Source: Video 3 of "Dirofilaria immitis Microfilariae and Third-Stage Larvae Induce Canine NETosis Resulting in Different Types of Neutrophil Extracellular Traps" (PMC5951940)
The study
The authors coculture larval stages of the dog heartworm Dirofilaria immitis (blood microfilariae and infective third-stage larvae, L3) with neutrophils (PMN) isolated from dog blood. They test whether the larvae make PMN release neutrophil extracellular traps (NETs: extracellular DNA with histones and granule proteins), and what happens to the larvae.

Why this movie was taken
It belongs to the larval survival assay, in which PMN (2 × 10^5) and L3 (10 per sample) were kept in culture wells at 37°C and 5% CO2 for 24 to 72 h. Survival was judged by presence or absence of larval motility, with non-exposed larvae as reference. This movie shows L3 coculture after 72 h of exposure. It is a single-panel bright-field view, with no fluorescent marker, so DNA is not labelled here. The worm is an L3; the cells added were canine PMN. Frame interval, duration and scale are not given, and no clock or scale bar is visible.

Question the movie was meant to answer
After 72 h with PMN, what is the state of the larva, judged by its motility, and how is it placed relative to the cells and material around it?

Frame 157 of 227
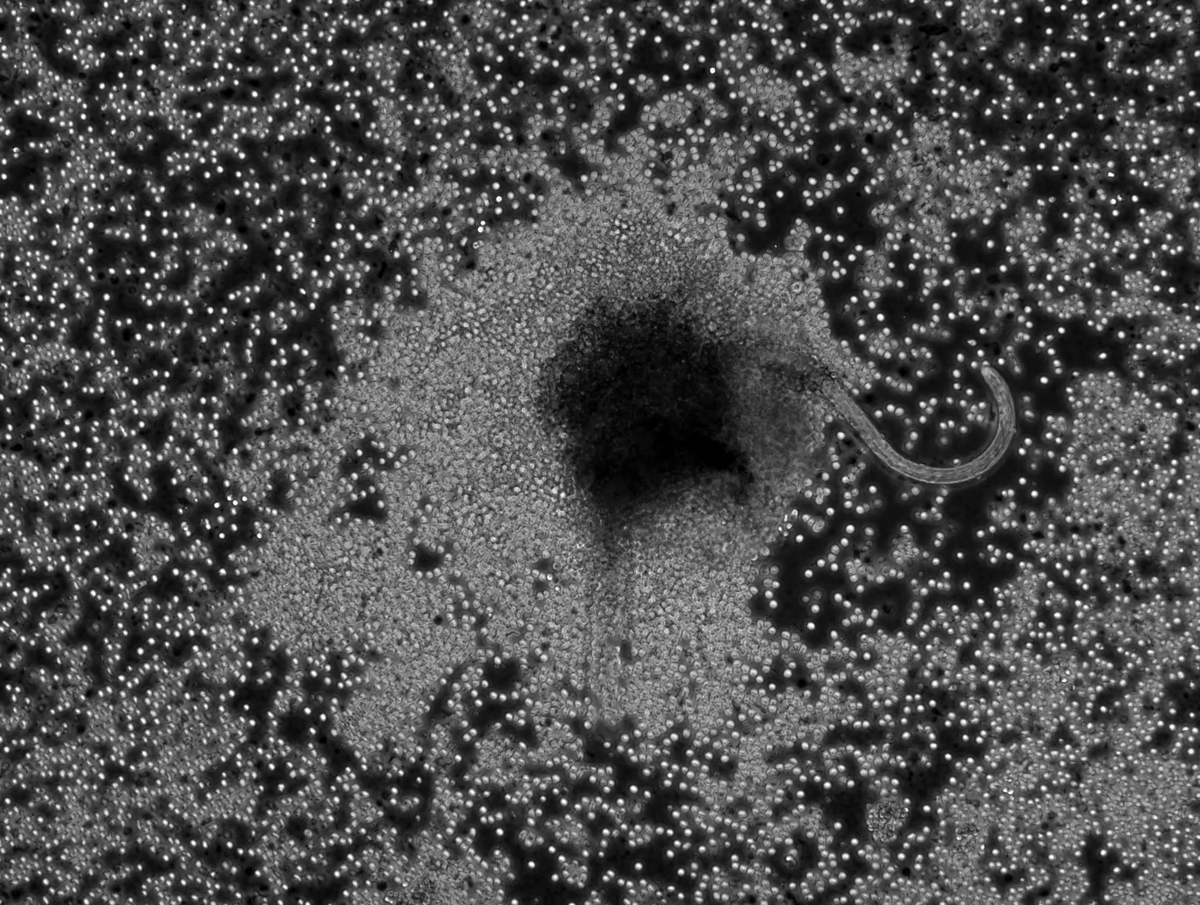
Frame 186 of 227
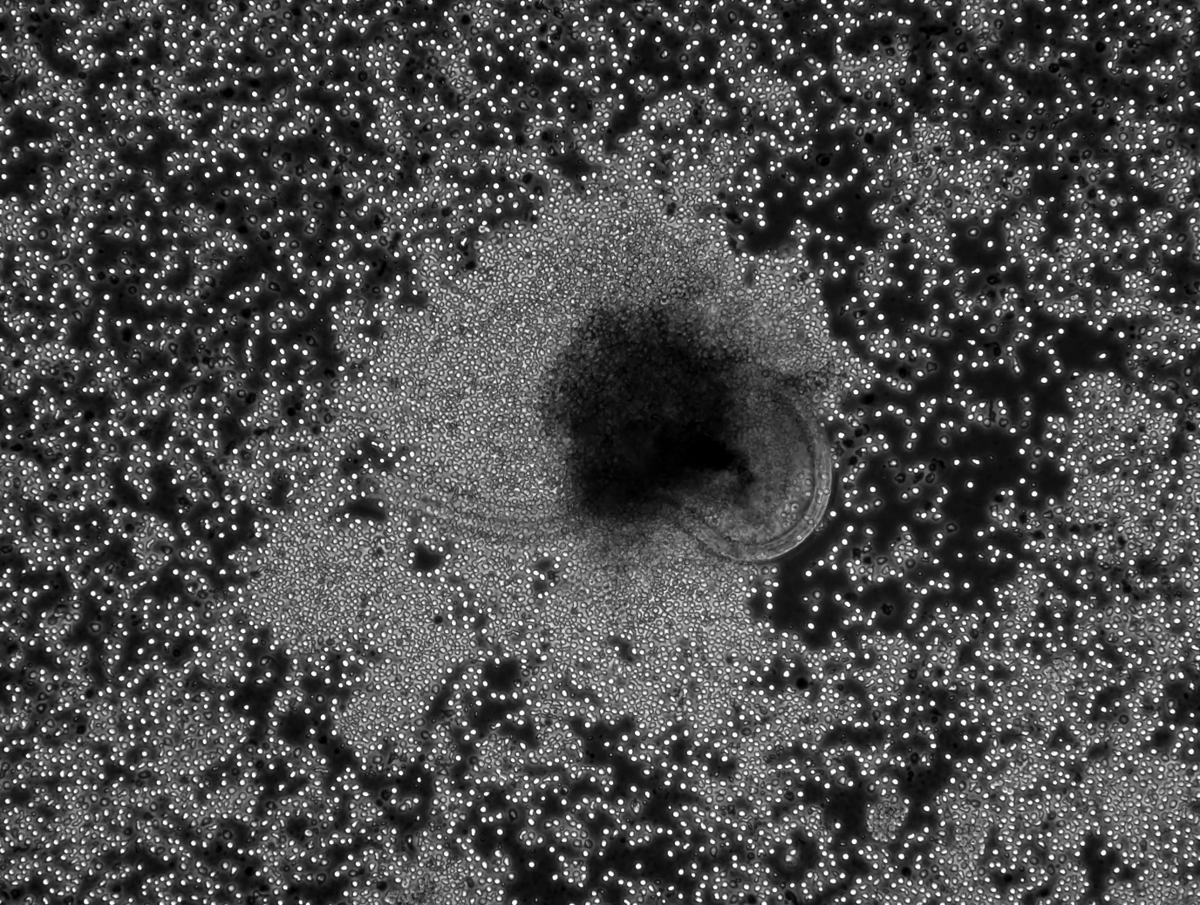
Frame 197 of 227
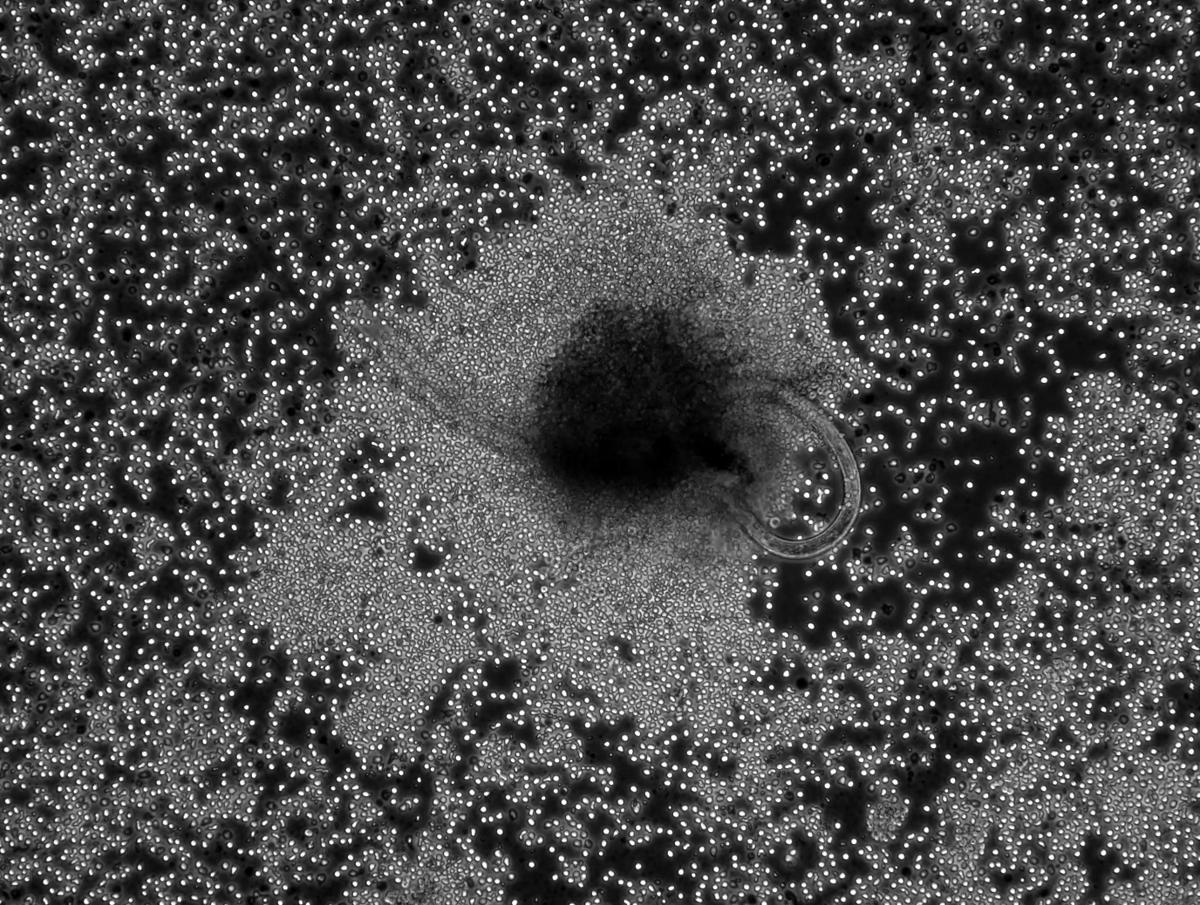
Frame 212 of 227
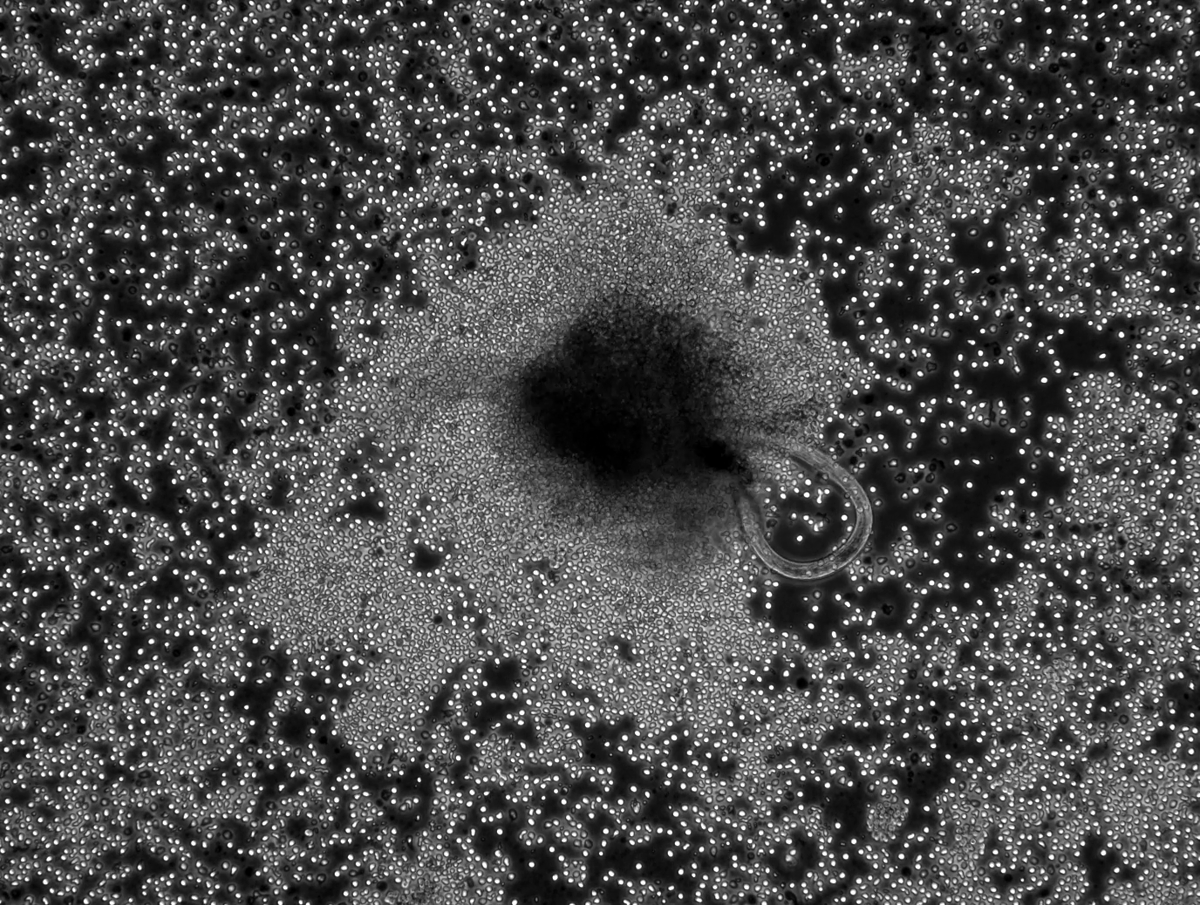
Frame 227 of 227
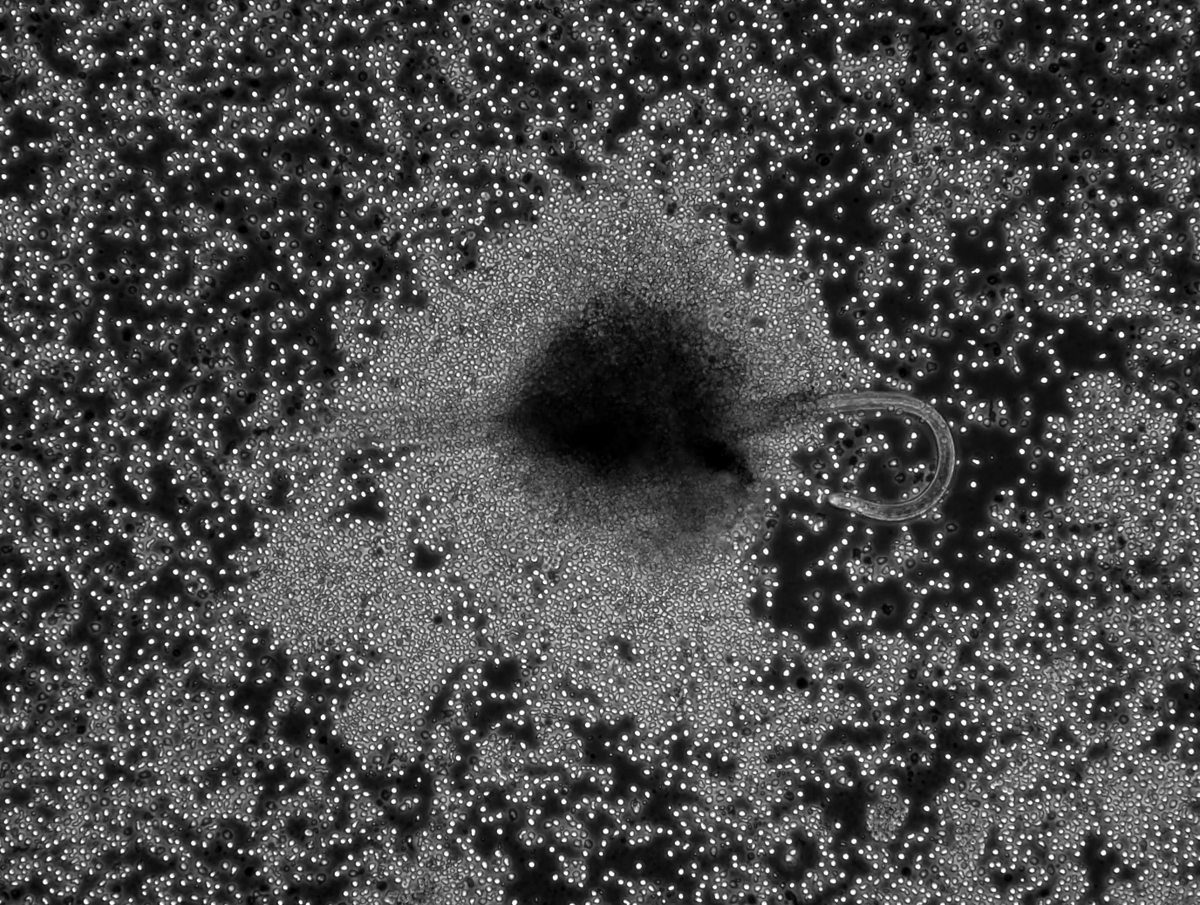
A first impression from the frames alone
The free tip may lodge against the fixed wedge, giving the larva a second hold just when the core is remodelled. From about 194 to 214 the tip end of the loop stays close to the wedge while the base re-angles by several body widths and the loop closes. In the same interval the core's dark centre shifts toward the far strand and the entry cells are dragged. By 220-227 the tip is clear and intact. Earlier strokes left the tip free in open medium and caused little lasting change. The larva may have briefly stuck or braced its tip on an immobile object and so pulled on its own trap. This revises the notes' reading that the tip was hidden rather than stuck: an intact tip afterwards does not exclude brief adhesion. Bracing would turn free bending into useful force, and adhesion would show that fresh cuticle contacts can still form and fail after 72 h. Both are inference.

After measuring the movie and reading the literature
Trapped heartworm larva's tip passes a dark spot
In one movie of one heartworm larva held in a clump of neutrophil material, the free tip slid past a fixed dark spot and slowed beside it for five frames, but most of the clump's movement came before that slowing, so a brace or second hold is not supported.

The larva is alive and bending strongly after 72 h, held at mid-body in a dark cell aggregate with its ends outside. Did its free tip take a second hold on a fixed dark wedge and so pull on the trap? There is one larva and one pass to judge. The tests that would decide it, a DNA label and depth imaging, cannot be run, and the timing test came out mostly against it.

The remodelling is real. The field is still from frame 157 and the wedge is fixed to about one pixel. The core, whose centroid had an SD under 3 px over the first 143 frames, moves 20 px sideways over 190-203 and 16 px upward over 209-214. The tip comes out intact at 218.

The lodging is not. The visible end slides from about 65 px away at frame 187 to the wedge's apex at about 210, then flicks about 15 px at 211-212. It nearly stops only at 213-217, while the loop advances 17 px. Just 10% of the core's path over 190-217 falls in that near-pause; 67% comes before 209. A tip pause also occurs in open medium at 85-91, although there the distal body was slow too.

Two things count against dismissing contact altogether. The core's fastest movement coincides with the tip's arrival, at 208-214. And a ring-like cell behind the departing tip moves back about 16 px toward the core while settled neighbours stay still. The place stays unsettled afterwards, unlike five clear open-medium places the tip had left. Loose veil cells may simply follow the flow, so a tether is possible, not shown.

I prefer an ordinary bending bout. The far strand, probably the other end of the same larva, sweeps as the sideways shift begins and swings back around the upward one. The statistical support is weak, and absent for the upward component, so the source of force remains untested.

The paper reports motile L3 entrapped in aggNETs at 72 h. Its Fig. 1B shows the same mid-body hold in a microfilaria, Fig. 5 the many aggNETs made with L3, and Image S1 cells and NETs close to a larval tip at 10 min. Anchor-like NET strands that slow larvae are already described for Haemonchus. The other two movies do not test the event. What is left is one possible brief touch: low interest.

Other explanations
1. Lodging or bracing on the wedge, about 0.10. FOR: near-pause of 5 frames while the loop edge moves 17 px; fastest core movement at 208-214 as the tip arrives; +4.6 px reversal at 217-221 as it leaves. AGAINST: the sideways shift came first; only 10% of the core path falls in the near-pause; the tip flicked about 15 px at 211-212. The wedge not moving does not decide: an immobile anchor would look the same.
2. Brief sticking to loose cells or veil, not to the wedge, with no shown role in the remodelling, about 0.25; compatible with the best explanation. FOR: 1 of 1 departures from the veil edge examined closely left a cell that moved back about 16 px; five clear open-medium places stayed still. AGAINST: one event; veil cells are loose and open-medium cells settled, so flow or wake is not excluded; template match at 219 only 0.52; no DNA label.
3. Tip sliding above or below the wedge, about 0.5; compatible with the best explanation. FOR: end veiled and blurred before 209, sharp after 217. AGAINST: depth cannot be read.
4. Drift, repeats, splicing: rejected for 157-227. Compression could delay small patch changes by a frame or so (inference).

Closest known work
Nearest: PMC4661960 (opened by passages), Haemonchus contortus L3 with bovine PMN: aggNETs entrap larvae, and fine strands have an 'anchor-like effect' that reduces forward motility, shown in movies. Same: live larva held in an aggregate with further attachments. Differs: species, culture time, strands rather than tip contact. Left as new: at most one brief tip contact at the trap's edge at 72 h in D. immitis, and a measured shift of the trap under a moving larva.
PMC5234842 (opened by passages): Brugia malayi microfilariae tethered in NETs on video; DNase virtually abolished PMN attachment without serum. Differs: stage; no tip contact or trap remodelling in the passages read.
PMC11902130 (opened by passages): eosinophil traps inhibit motility of Litomosoides microfilariae. Differs: cell type, stage.
PMC5951940 (source, opened by passages): motile L3 in aggNETs at 72 h.
One search on bracing against obstacles listed no larval parasite case; none of its papers was opened.

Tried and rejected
Tests needed and not possible here: DNA label for a strand, depth imaging, wake-flow control in the loose veil, repeats in other larvae. Automatic tip tracking locked onto disturbed cells in many frames and was not used. Patch matching inside the core underestimated movement, so the centroid was used. Darkest-blob wedge tracking drifted 7 px as shading in its box changed; template matching gave about 1 px. Strand speed versus core speed was too weak to assign force. Three of eight open-medium control places were spoiled by the worm.

